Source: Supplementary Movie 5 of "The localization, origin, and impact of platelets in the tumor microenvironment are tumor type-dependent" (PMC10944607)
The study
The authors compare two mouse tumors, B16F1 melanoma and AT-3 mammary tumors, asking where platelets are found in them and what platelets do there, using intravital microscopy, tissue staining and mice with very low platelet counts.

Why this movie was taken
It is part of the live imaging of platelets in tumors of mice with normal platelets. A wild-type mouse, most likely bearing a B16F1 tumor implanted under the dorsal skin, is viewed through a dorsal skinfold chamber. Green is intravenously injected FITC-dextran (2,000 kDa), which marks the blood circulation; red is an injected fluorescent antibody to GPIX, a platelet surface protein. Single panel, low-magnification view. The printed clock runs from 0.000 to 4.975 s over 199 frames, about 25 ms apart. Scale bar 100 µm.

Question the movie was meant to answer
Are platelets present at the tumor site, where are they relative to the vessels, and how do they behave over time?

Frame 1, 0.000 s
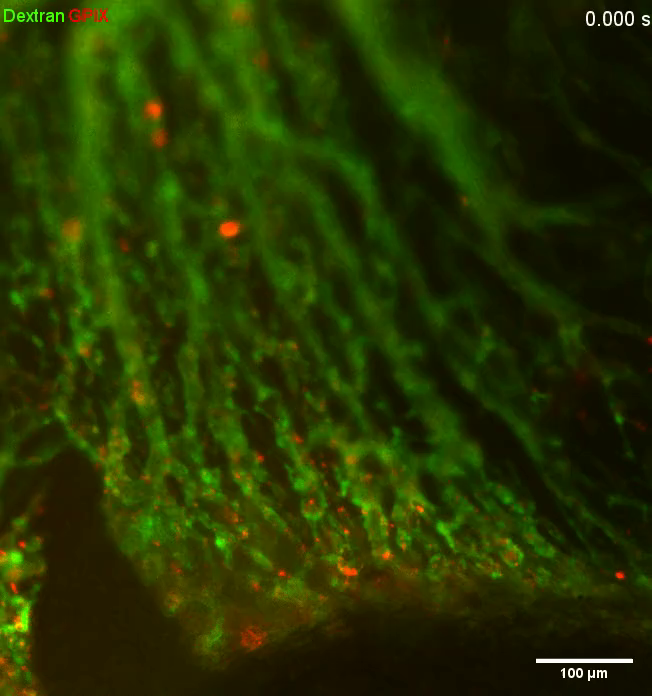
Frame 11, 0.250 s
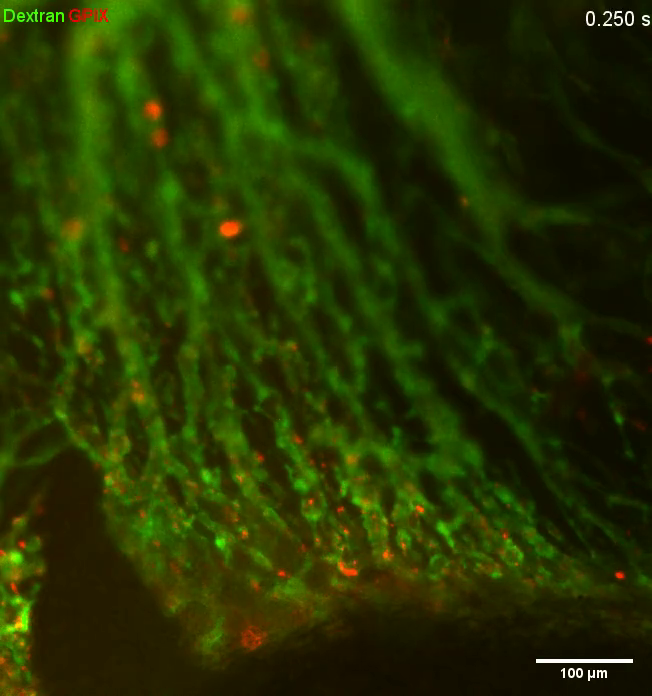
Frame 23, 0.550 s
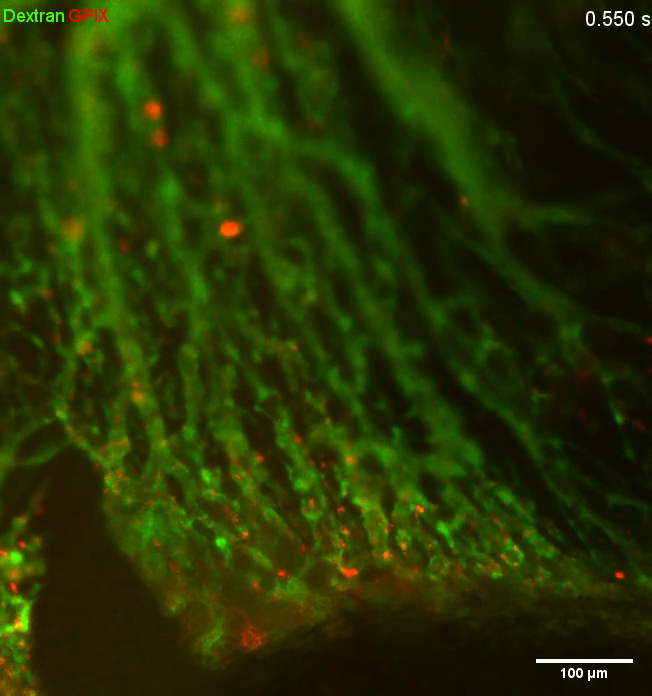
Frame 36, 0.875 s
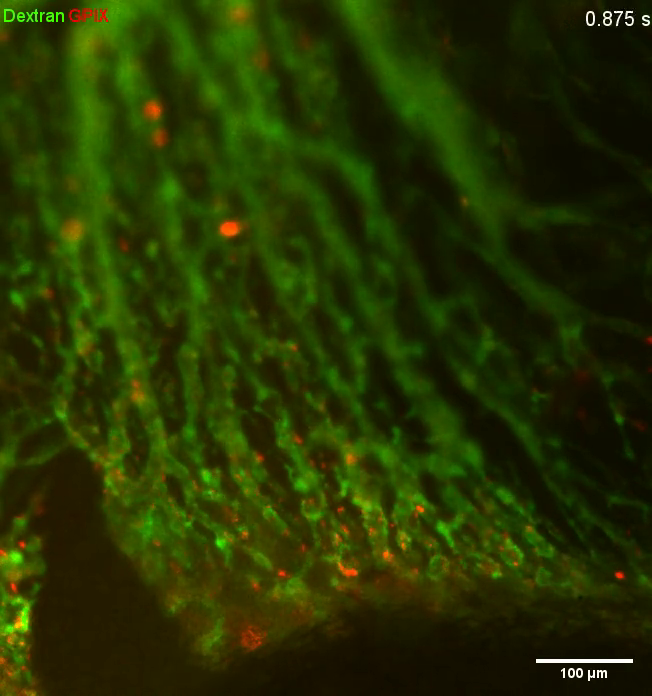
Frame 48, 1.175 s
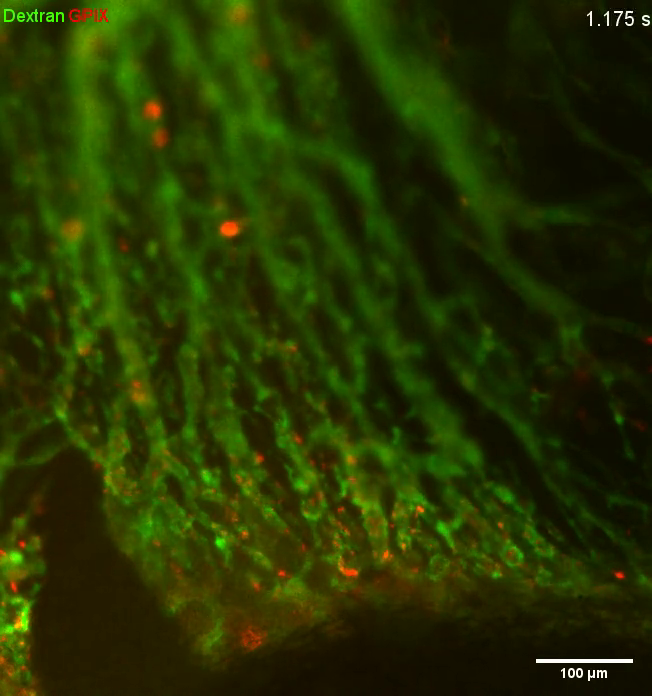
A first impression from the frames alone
Held GPIX foci brighten and dim as flowing platelets pass over them, without net growth. Seen: the border cluster keeps its base while its curved arm fills and empties many times. On the arched vessel, GPIX signal appears upstream of a fixed focus (about 4.15-4.20 s), overlaps it (about 4.25-4.30 s), then appears downstream (about 4.40 s) while the focus returns to its earlier brightness. A narrow vessel shows a similar merge from 2.45 to 2.75 s. Inference: much of the flicker is transit past a lodged body, so brightness alone would wrongly suggest recruitment and embolization. It also means existing deposits capture few arriving platelets over 5 s, which would suit old, passivated aggregates or label inside phagocytes better than a growing thrombus.

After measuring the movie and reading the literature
Flowing platelets briefly brighten a stuck platelet spot
In a mouse tumor, one stuck platelet spot clearly brightened and recovered as labelled material flowed past or over it, but only 1 of 11 arrivals there did this fully, and over five seconds the stuck spots behaved no differently from ordinary stretches of flowing vessel.

What fails first. At the best focus, a strict count finds one complete pass in 11 arrivals, and random times give nearly as many (0.84). The film therefore documents one clear event, not a demonstrated routine. Captures per passage could not be counted, and no activation, age or phagocyte marker is present.

What is seen. Platelets held in a vessel and those flowing past carry the same label, so in a widefield view they add together. The field is steady. At a vessel junction a GPIX pulse climbs the feeder from 4.05 to 4.25 s, reaches the fixed focus at 4.30 s and appears in the exit arch at 4.40-4.53 s. One farther site breaks the order. The focus rises from 125.9 to 173.5 and settles at 131.4, about one standard deviation above its start. By eye, other tracks also enter and leave.

How general it is. Signal that leads on one side and lags on another is found at 27 of 40 foci, but also at 65 of 80 vessel sites without a focus. That is ordinary flow through the bed. At the best focus, arriving signal explains about 18% of fast variation, and adding all branches is no better than the control. 'Much of the flicker is transit' is plausible but unproven.

Growth. Of 38 foci, 2 gain and 3 lose by the set threshold, inside the spread of 600 control sites. After brief brightenings, 18% stay up and 23% go down, again like controls. A one-unit gain would be flagged at only 68% of foci, so single captures remain possible. The border cluster goes partly against the claim: a spot in its arm steps up near 3.1 s, and its body trend is positive (p 0.006), although whole-cluster flux is not significant and the core is clipped. Two other foci dim lastingly.

Other movies. MOESM8 agrees (8 gains, 6 losses of 52). The AT-3 movie does not (6 gains, 1 loss of 15). Three slower movies cannot test passage.

The source paper already reports firmly held platelets lasting minutes; Fig. 3 shows what looks like this field. In the parts read it measures neither passage nor capture. What remains is a modest caution: brightness at a fixed spot should not be read as recruitment. Cause and adhesiveness of these deposits are untested, so interest is low.

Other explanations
1. Real capture and loss at single foci: for, the focus-16 step, dimming of foci 0 and 21, 6 of 15 gains in MOESM1; against, 2 gains and 3 losses of 38 here, within the control spread. About 30% for some foci.
2. Attached material swaying or changing shape: for, the arm bends beside a constant base; against, focus-12 centroid wander is only 0.2-0.3 px. About 50% for the arm.
3. Compression, clipping or motion: for, weak 4-frame rhythm and clipped cores; against, little 10 Hz power and steady bright bodies. About 10% as main cause.
4. Passivated or phagocytosed label: compatible, untested. About 10-15%.
5. Growing thrombus: not seen in 5 s, which is too short to exclude it; clipped cores would hide growth.

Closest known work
Nearest opened: PMC10944607 (source, passages). Same: persistent platelets held in perfused tumor vessels. Left as new: only a brightness measurement of one pass over a held focus and a no-common-gain count, which non-focus sites share. It describes Manegold et al. (not opened) as finding slightly increased rolling and no firm adhesion in other tumors. PMC5576334 (passages): arterial injury thrombi that form and, in mutant mice, detach; no tumor and no passage analysis in the passages read. PMC8426228 (not opened, abstract opening only): tumor window-chamber vessel imaging; platelets not mentioned there. Six searches of titles and abstracts found no paper on this exact event.

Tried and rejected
Strict arrival test at focus 12: 1 of 11, chance 0.84. Single lag correlations: main feeder r 0.40, p 0.09; some significant lags pointed the wrong way. One-speed template through the focus: upstream-downstream r <=0.28, negative at faster speeds. In an earlier, smaller-control version of the net-change test, 0 gains and 3 losses of 44 foci. A check returned no output and was rewritten as; the same code failed on MOESM9 for want of a focus above threshold, not used as a negative. The reader's narrow vessel at 2.45-2.75 s has no coordinates; in that window signal arrives by the left arch and leaves by the right at focus 12 by eye, possibly another site; the 2.38 s arrival failed the strict test (focus z 0.64). Not possible here: P-selectin or integrin probe, sparse label, minutes of fast imaging, depth sectioning. Not run: a kymograph through every focus.

